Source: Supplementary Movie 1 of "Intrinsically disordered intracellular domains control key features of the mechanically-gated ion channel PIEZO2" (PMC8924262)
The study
The authors delete, one at a time, the seven large intracellular domains of mouse PIEZO2, a mechanically gated channel, express the mutants in mouse Neuro2a cells lacking PIEZO1, and test channel function with patch clamp, TIRF microscopy and neurite outgrowth assays.

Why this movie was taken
It is the full-length PIEZO2 recording; Supplementary Movie 2 is its counterpart with a mutant lacking one domain (IDR5). The cell expresses PIEZO2 tagged at its C-terminus with the red fluorescent protein mScarlet, shown in grey. TIRF illuminates only a thin layer at the cell-substrate interface, so bright spots are tagged channel clusters at or near the membrane facing the glass. Yellow lines are tracks of individual clusters drawn by the TrackMate software, not fluorescence. Live imaging at 37 °C and 5% CO2, with no mechanical stimulus described. Single panel, 295 frames, about 0.1 s apart, about 30 s in total (clock in seconds). Scale bar 2 µm.

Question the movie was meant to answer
Do PIEZO2 clusters change position over time, and if so, how does each one move?

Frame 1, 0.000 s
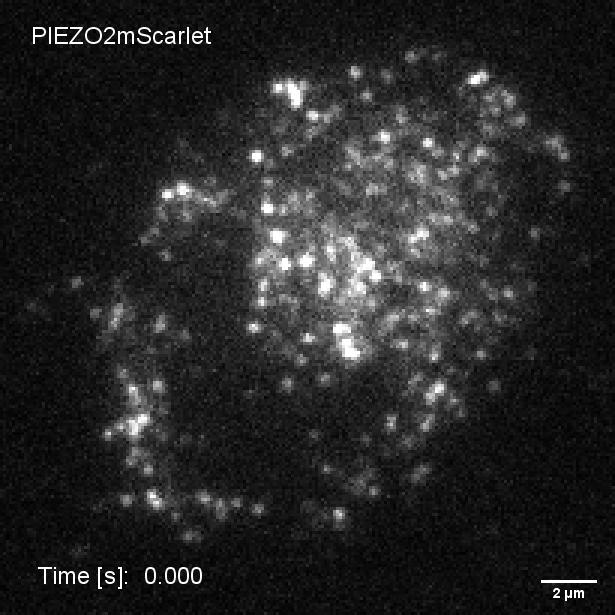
PIEZO2 sits in the basal membrane of this Neuro2a cell as a mechanically gated cation channel. Structural work shows a trimer whose three long, curved blades bend the membrane into a dome around a central pore; force on the membrane is thought to flatten the blades and open the pore. Large intracellular domains link the blades' transmembrane helices and face the cytoplasm, where they could contact the cytoskeleton or influence gating and mobility. With PIEZO1 absent, the cell cannot use that channel to sense force. The full-length protein sets the reference here: its clusters may drift freely, stay confined or tethered, or be carried along a path, and the IDR5 deletion can then be compared with it.

At the start, with no applied force, PIEZO2 is already organised into many discrete clusters rather than spread evenly. They crowd under one broad part of the cell and string along its margins, separated by nearly empty zones where the membrane probably either lifts off the glass or holds few channels. Brighter clusters probably contain more channels or are several unresolved neighbours, and some may be vesicles just beneath the membrane. The signal reports location, not whether channels are open, and one frame cannot yet reveal motion.

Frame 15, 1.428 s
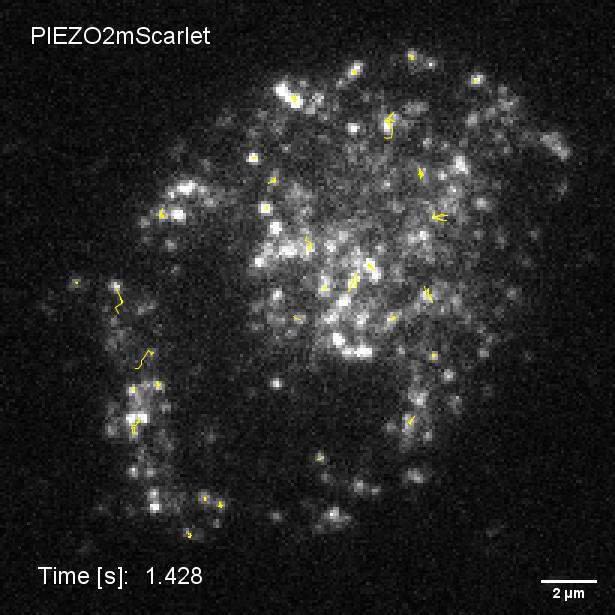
PIEZO2 clusters are mobile even without applied force, but very unequally so. Many stay almost put: several bright clusters at the cell margin and along the edge of the dense patch shift by no more than about 0.2 µm in 1.4 s, and their tracks are little more than dots. A few travel much farther. One on the sparse side of the cell follows a bent path of nearly 1 µm, and another near the upper part of the patch moves about as far, then doubles back. The cell's outline holds still, so the clusters are moving within it.

The quiet clusters are probably confined, perhaps by the cortical actin mesh, by links through PIEZO2's intracellular domains, or simply by their size. The long paths could be free membrane diffusion or a short run by a motor-driven vesicle; so few steps cannot distinguish them. Within the crowded patch, some zigzags may be the tracker switching between neighbours.

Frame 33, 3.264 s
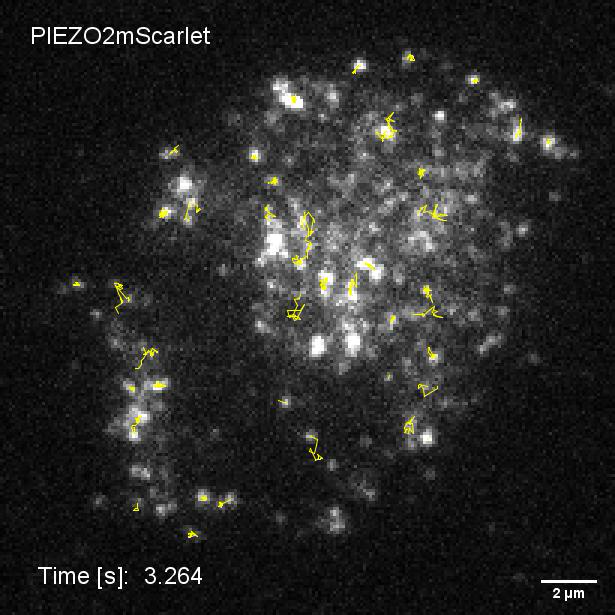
Over this interval PIEZO2's behaviour looks more like confinement mixed with random wandering than transport. The quiet clusters along the upper margin and near the lower-left edge still cover only about 0.2–0.3 µm after more than 3 s, so their confinement outlasts the first short window and something probably holds them locally. The mobile clusters do not keep going. The one on the sparse side that had run nearly 1 µm now jitters around the end of its path, and its neighbour nearer the left margin has folded back on itself. Such stalls and reversals weaken the idea of a sustained motor-driven run, though brief vesicle movements remain possible.

Mobility can also change: a cluster in the sparse zone below the patch lingers for about 1.5 s, then moves roughly 0.8 µm within about 0.6 s. The spot stays visible under its track the whole way, so this is probably an escape from a trap rather than a link to another cluster. Bright clusters at the patch's lower edge also rearrange. The longest path, inside the crowded patch, is least trustworthy because neighbours could be confused.

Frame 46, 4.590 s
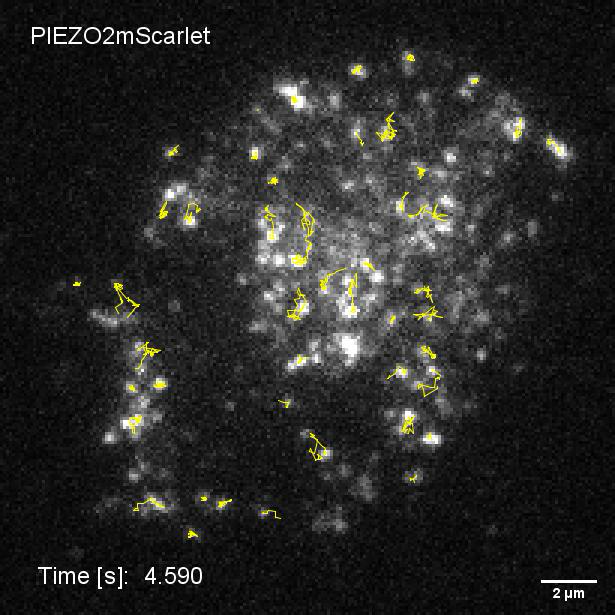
PIEZO2 signal in the lower part of the crowded patch lines up and comes apart again within about a second. Spots spread over nearly 3 µm merge into one narrow column by 3.7–4.0 s, and by 4.4 s most of the brightness sits in a compact mass at the column's outer end. A tubular carrier or vesicles lined up along a filament just beneath the membrane would look like this, but so would separate clusters crossing by chance where neighbours lie only about 0.7 µm apart.

Two tracks make fairly straight moves here. One cluster that had jittered in place follows a smooth arc of about 0.7 µm over roughly 0.7 s, and its neighbour steps about 0.6 µm toward the patch's lower edge. Both follow the forming column, and the first track then ends without a distinct spot, so the tracker may be following the column's changing shape. A few straight steps among many random ones also need no motor, so transport is possible but not required.

At the patch's left edge another assembly resolves into several smaller spots, suggesting that some bright clusters are loose groups of neighbours. Meanwhile the upper-margin clusters remain confined, so quiet and mobile populations coexist in the same cell.

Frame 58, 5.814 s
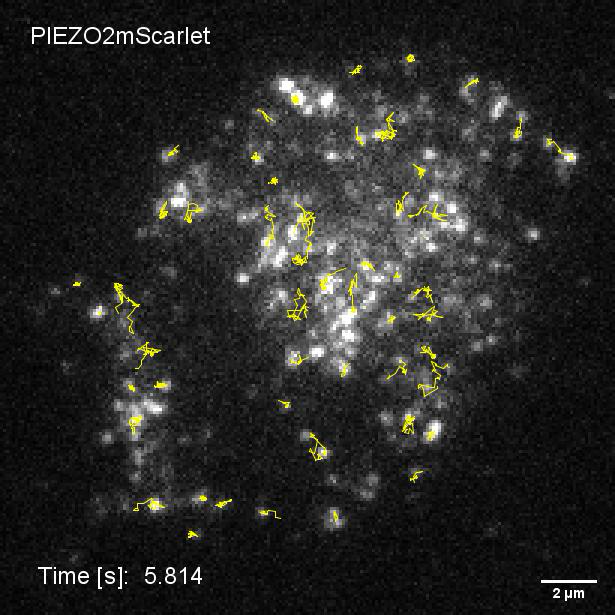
PIEZO2 clusters keep regrouping, and some assemblies split while others compact. The big bright assembly at the lower edge of the crowded patch stretches and then breaks into a chain of smaller spots within about 0.6 s, while on the sparse side a faint streak near the left margin draws into one bright spot that persists. This supports loose groups of neighbours, or clustered vesicles, over rigid aggregates; brightening could also mean that material moved closer to the glass.

The margins are less quiet than I said: the upper-left assembly now shows separate bright spots, and a right-margin cluster's track steps outward by about 0.6 µm. That cluster was already elongated, so the tracker may have switched between two neighbours. The stalled sparse-side cluster, by contrast, appears to move again, its path extending by about 0.6 µm before it returns, so its pause was probably temporary confinement rather than permanent tethering.

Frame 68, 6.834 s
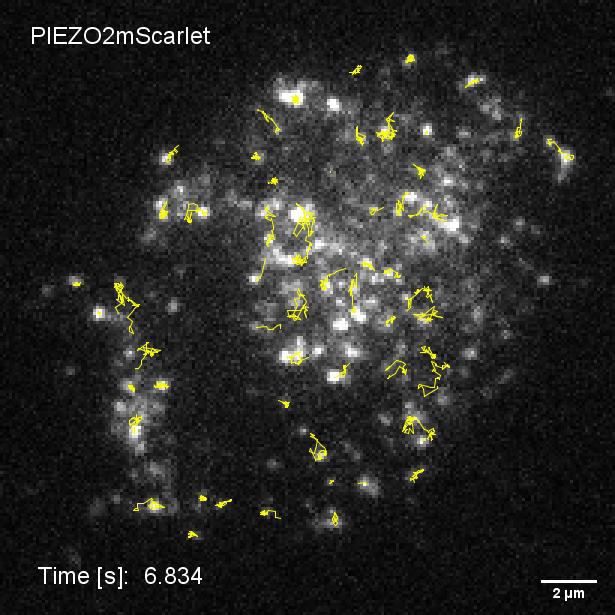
PIEZO2 clusters continue to show two behaviours at once. Several make short, fairly straight moves. On the left flank of the crowded patch, one cluster runs about 0.8 µm outward within roughly half a second, then stays near the end of its path, and another below it wanders outward by a similar distance. Near the upper-left margin, a track instead lengthens inward to nearly 1 µm. With no shared direction, whole-cell drift or a bulk flow of cortex is unlikely; individual vesicle runs or brief free diffusion fit better. Meanwhile a bright cluster near the left margin barely moves, so local confinement persists.

Inside the patch, a bright column forms and within about 0.5 s separates into a compact upper spot and a lower band, again suggesting loose groups. One correction: some unchanged tracks now have no clear cluster beneath them, so a short track alone does not prove confinement; the cluster may have left the TIRF layer, bleached or been lost by the tracker.

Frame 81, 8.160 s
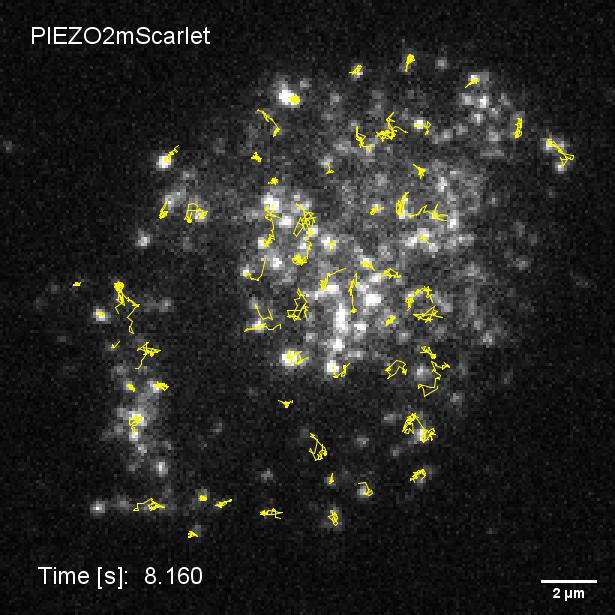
PIEZO2 clusters keep up their mix of local confinement and modest excursions, while signal in the crowded patch turns over quickly. On the patch's left flank, the cluster that ran outward hooks on by only about 0.3 µm, and the one below it extends about 0.4 µm further outward. The bright left-margin cluster again barely moves; it formed at about 5 s, so its confinement has now lasted about 3 s.

Near the top of the patch, a spot brightens within about half a second and then fades with little sideways movement. A vesicle approaching the membrane and withdrawing would fit, as would membrane height changes in the TIRF layer; fusion is possible but not shown. A large bright assembly at the patch's upper left gives way to smaller spots, while a bright column re-forms lower down, favouring loose, short-lived groups.

At the right margin, the track now doubles back between two separate spots, strengthening my suspicion that its outward step was a switch between neighbours.

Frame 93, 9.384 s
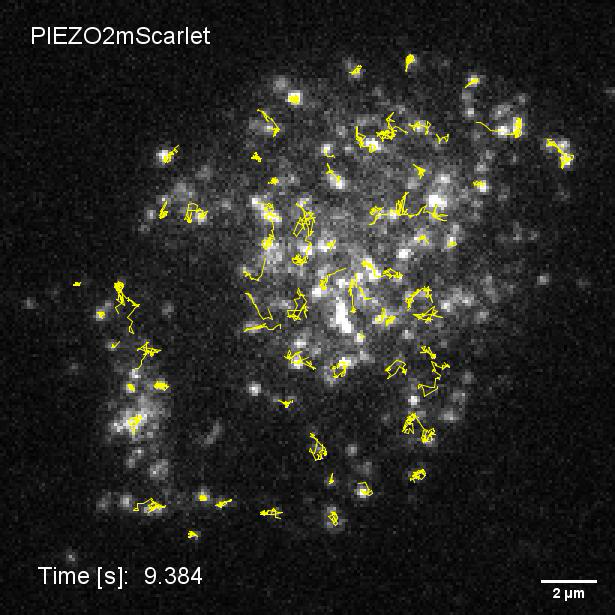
PIEZO2 clusters again show quick runs beside local confinement. Near the upper-right margin, a newly tracked cluster moves nearly 1 µm along a smooth, outward path in roughly half a second, then lies beside a cluster that has stayed put. This could be a vesicle run just beneath the membrane, although a brief fast stretch of diffusion remains possible. Lower on the same flank, another newly tracked cluster brightens and holds within about 0.3 µm for nearly 1 s, so neighbouring clusters differ in mobility.

In the upper patch, one dim spot is replaced by two bright ones that end about 1.2 µm apart. A loose pair may have separated, or a second vesicle may have entered the TIRF layer. In the lower patch, the bright column keeps its place for over 1 s while compacting and lengthening, so at least this assembly is longer-lived than I suggested; its members may exchange within a locally held site.

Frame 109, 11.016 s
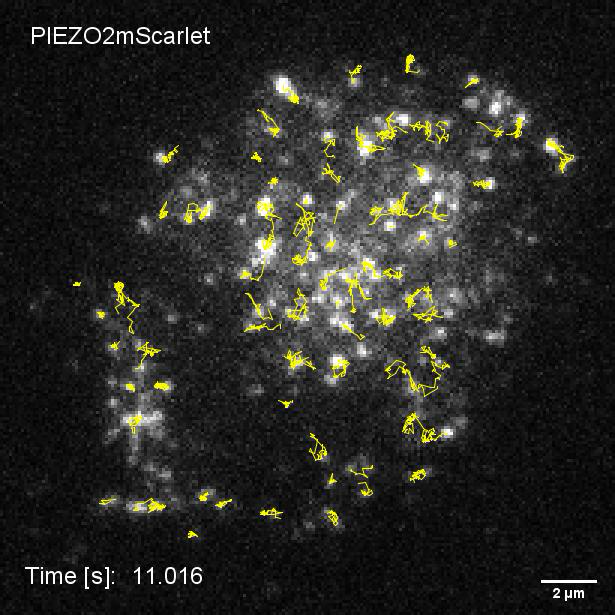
The long-lived assembly in the lower patch comes apart. Its PIEZO2 signal first lengthens into a bright, curved streak about 2 µm long within half a second, then dims by 10.2 s and is reduced to scattered small spots by about 10.7 s. A rigid aggregate would not do this; a tubular carrier or a row of vesicles along a filament, briefly close to the membrane, would fit. Loss of brightness may mean withdrawal from the TIRF layer as well as dispersal. A track from its outer end runs back nearly 1 µm along the streak, although the tracker could be following the fading shape.

At the upper-left margin, a cluster held for over 9 s is replaced by a brighter one about 0.7 µm further outward, where a dim neighbour already lay. The two may have merged, or the tracker switched to the neighbour. The bright left-margin cluster still stays put, though dimmer, so confinement can be long-lived at one site while ending at another.

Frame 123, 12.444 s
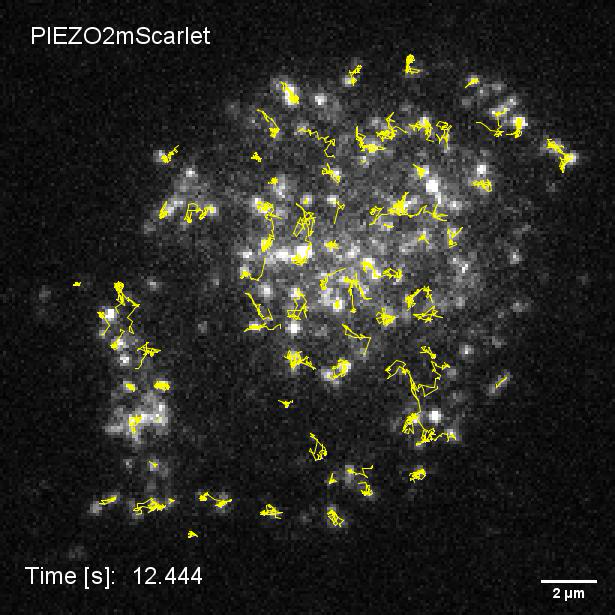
PIEZO2 assemblies keep changing shape while staying roughly in place. On the left flank of the crowded patch, a bright assembly gives way by 12.2 s to a beaded band that reaches more than 2 µm inward by 12.4 s, brightest then at its inner end. Vesicles lining up beneath the membrane would fit, as could clusters gathering in it. In the upper right of the patch, another assembly stretches into a streak by 11.7 s, then compacts about 0.5 µm from its start; its track stays behind, so the tracker missed this shift.

A cluster near the top moves about 1 µm outward over roughly 1.4 s and stays visible beneath its track, so this displacement is real. It pauses midway for about 0.4 s, which fits diffusion with brief trapping at least as well as a vesicle run.

At the upper-left margin, the bright signal returns about 0.5 µm inward after 11.7 s. I now find a permanent merger there less likely than movement, or alternating brightness, between adjacent sites.

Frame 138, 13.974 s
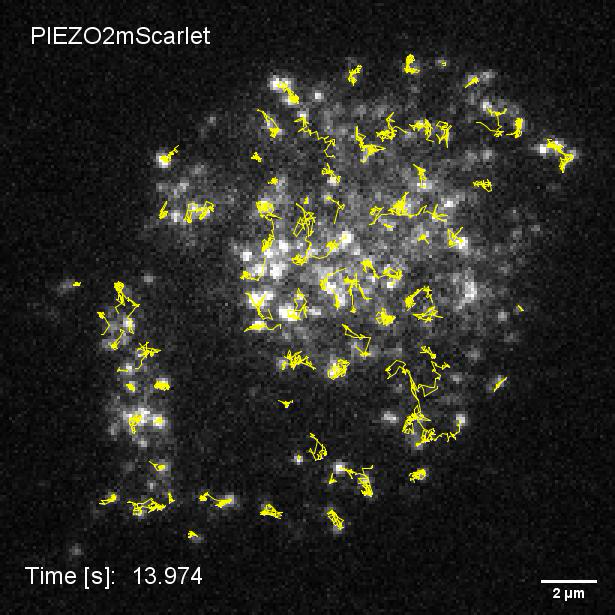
PIEZO2 assemblies keep dispersing and re-forming while the wider pattern changes little; only the crowded patch's left edge now lies about 0.5 µm farther out than in the first 10 s. The beaded band on this flank breaks up by about 12.95 s. A track from its inner end then extends roughly 1.2 µm toward the patch centre over about half a second, and a bright spot stays at the far end. This could be a vesicle run or fast diffusion out of the band, but an already tracked neighbour lay on that path, so a tracking switch is equally possible. The upper-right assembly also stretches, splits into two spots and fades.

Just outside the patch's upper right, a spot brightens and vanishes within about 0.5 s, almost without moving sideways. That suggests withdrawal from the TIRF layer; no spreading is visible to support fusion. On the patch's right side, by contrast, diffuse signal condenses into a spot that holds for 0.5 s.

The right-margin track now has a spot at each end, further support for two neighbours, and the upper-left margin signal again brightens at its outer site, fitting alternation between sites.

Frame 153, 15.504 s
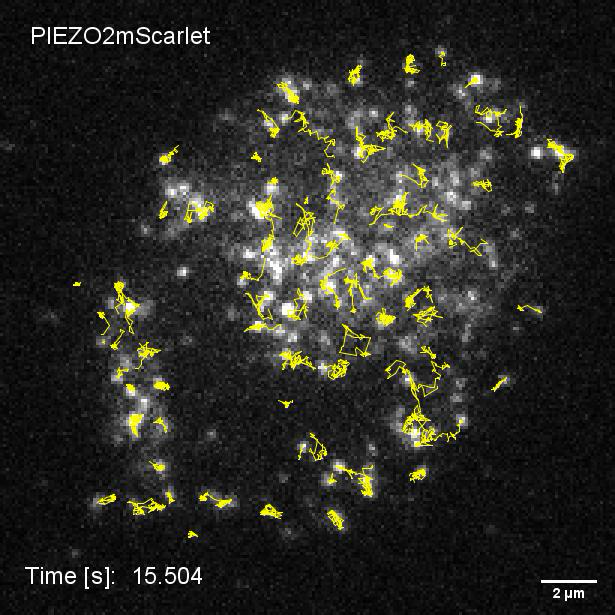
PIEZO2 clusters on the right side of the crowded patch now make two outward excursions. One track advances nearly 1 µm by about 14.7 s and then zigzags near its end, which fits a short vesicle run or fast diffusion followed by local trapping. Farther out, a dim cluster moves about 0.8 µm outward over roughly 1 s along an almost straight line, reaching the sparse edge of the cell by 15.2 s and stopping there. It stays visible beneath its track and has no close neighbours to be confused with, so this is better evidence for real movement, though not for its cause.

Elsewhere, assemblies gather and loosen in place. On the left flank, separate spots draw into one compact mass by about 15.0 s, then open into a chain by 15.5 s. In the upper right, a bright spot holds still for about 0.4 s and then gives way to diffuse, elongated signal. The right-side condensation I noted earlier also proves temporary.

Below the patch centre, one track closes a square loop roughly 1 µm across; such angular jumps could be switching between neighbours rather than a real circuit.

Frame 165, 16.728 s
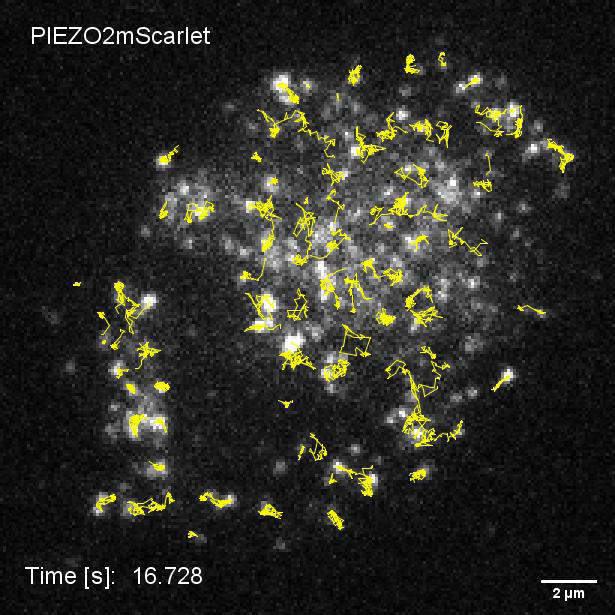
PIEZO2 assemblies on the inner left flank of the crowded patch briefly line up and then disperse. Bright spots there stretch into several oblique, roughly parallel streaks up to about 1 µm long by 16.1 s, then fade to diffuse signal by 16.7 s. Vesicles or short tubular carriers aligned along shared cytoskeletal filaments would fit, but parallel clusters in a rippling basal membrane could look similar. In the upper right, a compact spot opens into a curved streak by 16.3 s and then loosens, so the gathering-and-loosening cycle continues at separate sites.

At the patch's lower left, faint elongated signal becomes a compact bright spot within about 0.2 s without shifting sideways, suggesting local gathering or approach to the glass. On the sparse side, bright signal near the left margin shifts about 0.7 µm toward the cell interior, with its track following. It begins as an elongated group more than 1 µm long, however, and at 15.8–16.0 s a short row of spots spans part of the nearly empty zone and reaches the group's inner end. Travel of one cluster, regrouping within the assembly or arrival of these spots could each explain the shift. At the lower-right margin, another cluster brightens near its track end but barely advances, a reminder that brightness and movement can change independently.

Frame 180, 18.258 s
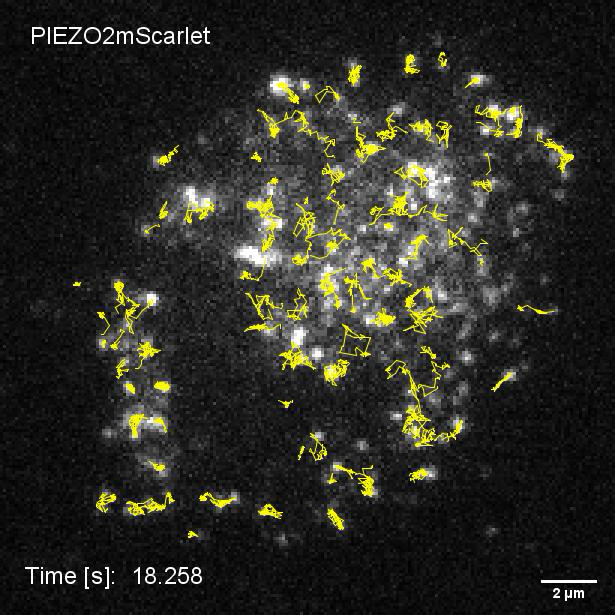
PIEZO2 gathers into new large assemblies at the edges of the crowded patch, while its small, confined clusters mostly keep their places. On the left flank, signal lines up in a bright streak by 17.5 s, and by about 17.95 s a compact, elongated mass roughly 1.5 µm long lies at its lower, outer end and persists. Vesicles or a tubular carrier moving along a filament would fit, but separate material approaching the glass could look similar; no track follows the mass, so this transfer is unconfirmed. In the upper right, scattered spots form an arc and then draw together by 18.3 s, continuing the gathering-and-loosening cycle.

On the sparse side, the cluster that moved inward now holds near its new position, which suggests local trapping after a run. By contrast, the bright cluster at the upper-left margin dims nearly in place, pointing to withdrawal from the TIRF layer or loss of channels rather than lateral travel. On the right flank, the dim cluster that had moved outward waits until about 17.5 s and then moves about 0.4 µm further out along the same line, still visible beneath its track. This stop-and-go advance into a region with few other channels is the clearest single-cluster displacement so far.

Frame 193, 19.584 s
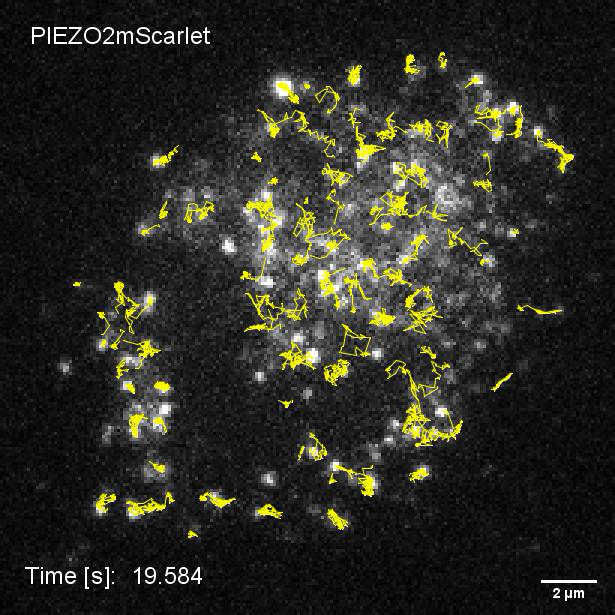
The large PIEZO2 mass on the left flank loosens into spots by about 19.0 s, tightens into an elongated band by 19.2 s, then breaks up within about 0.4 s, leaving separate spots on either side, one about 1 µm further outward. Vesicles bunching and leaving would fit, but no track follows a spot out, and some of the signal may simply have left the TIRF layer. In the upper right, the arc likewise loosens, re-forms as an oblique streak and ends as a diffuse patch.

A spot arises in place below the patch by about 19.2 s and stays. The bright lower-right margin cluster fades by 18.9 s, while a dimmer spot now lies about 0.8 µm further outward in line with its track; the cluster may have moved on, or a separate dim neighbour may be all that remains. On the right flank, the outward-moving cluster creeps about 0.2 µm further. On the sparse side, the cluster that shifted inward still holds its new position, strengthening the case for trapping. Signal at the upper-left margin is bright again, so its earlier dimming was probably reversible movement relative to the glass rather than channel loss.

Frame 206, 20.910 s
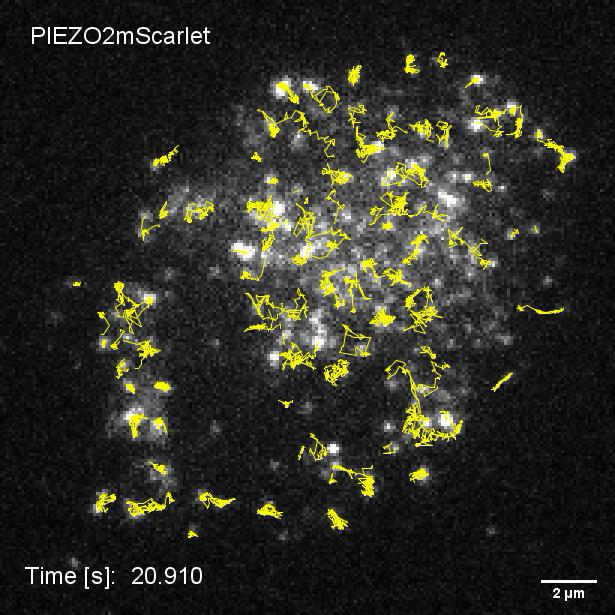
The PIEZO2 cluster left outside the patch's left flank does not keep leaving: it shifts about 0.5 µm back toward the patch, mostly by 20.0 s, while brightening into a short streak. It then largely holds as a new track starts there. A vesicle reversing along a filament and pausing would fit, but merging with a neighbour could also move the centre of the signal. This weakens my earlier suggestion that it was departing from the dispersed mass.

Nearby, the left-flank and lower-left assemblies gather bright spots again. In the upper right, diffuse signal thins, then condenses into a bright streak by 20.5 s that persists, so this site keeps re-forming assemblies, probably with local retention beneath the membrane.

Sparse-zone behaviour stays mixed: an outer-left cluster disappears without its track advancing, consistent with leaving the TIRF layer or bleaching. The cluster that had run inward remains at its new position, so its trapping has now outlasted 4 s.

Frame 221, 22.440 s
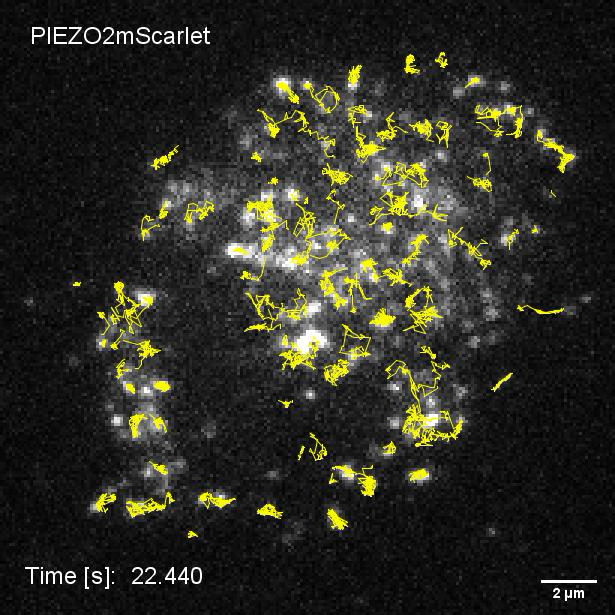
PIEZO2 gathers strongly at one site while dispersing at another, so the turnover of assemblies is local rather than cell-wide. At the lower left of the crowded patch, scattered spots are still separate at 21.2 s, line up as a column by 21.6 s, brighten by 21.9 s and then draw into one compact mass about 1 µm across by 22.4 s. Because lining up precedes compaction, vesicles converging along a filament or a tubular carrier would fit, but approach to the glass could add brightness, and no track follows material in.

In the upper right, the streak I described as persistent in fact fades to diffuse signal by about 21.6 s; a compact spot then appears about 1 µm away, with no visible link. On the inner left flank, a bright column forms and loosens within about 0.5 s.

Below the patch, a bright spot vanishes within 0.3 s, probably leaving the TIRF layer. The sparse-zone cluster that ran inward still holds, its trapping now exceeding 5 s.

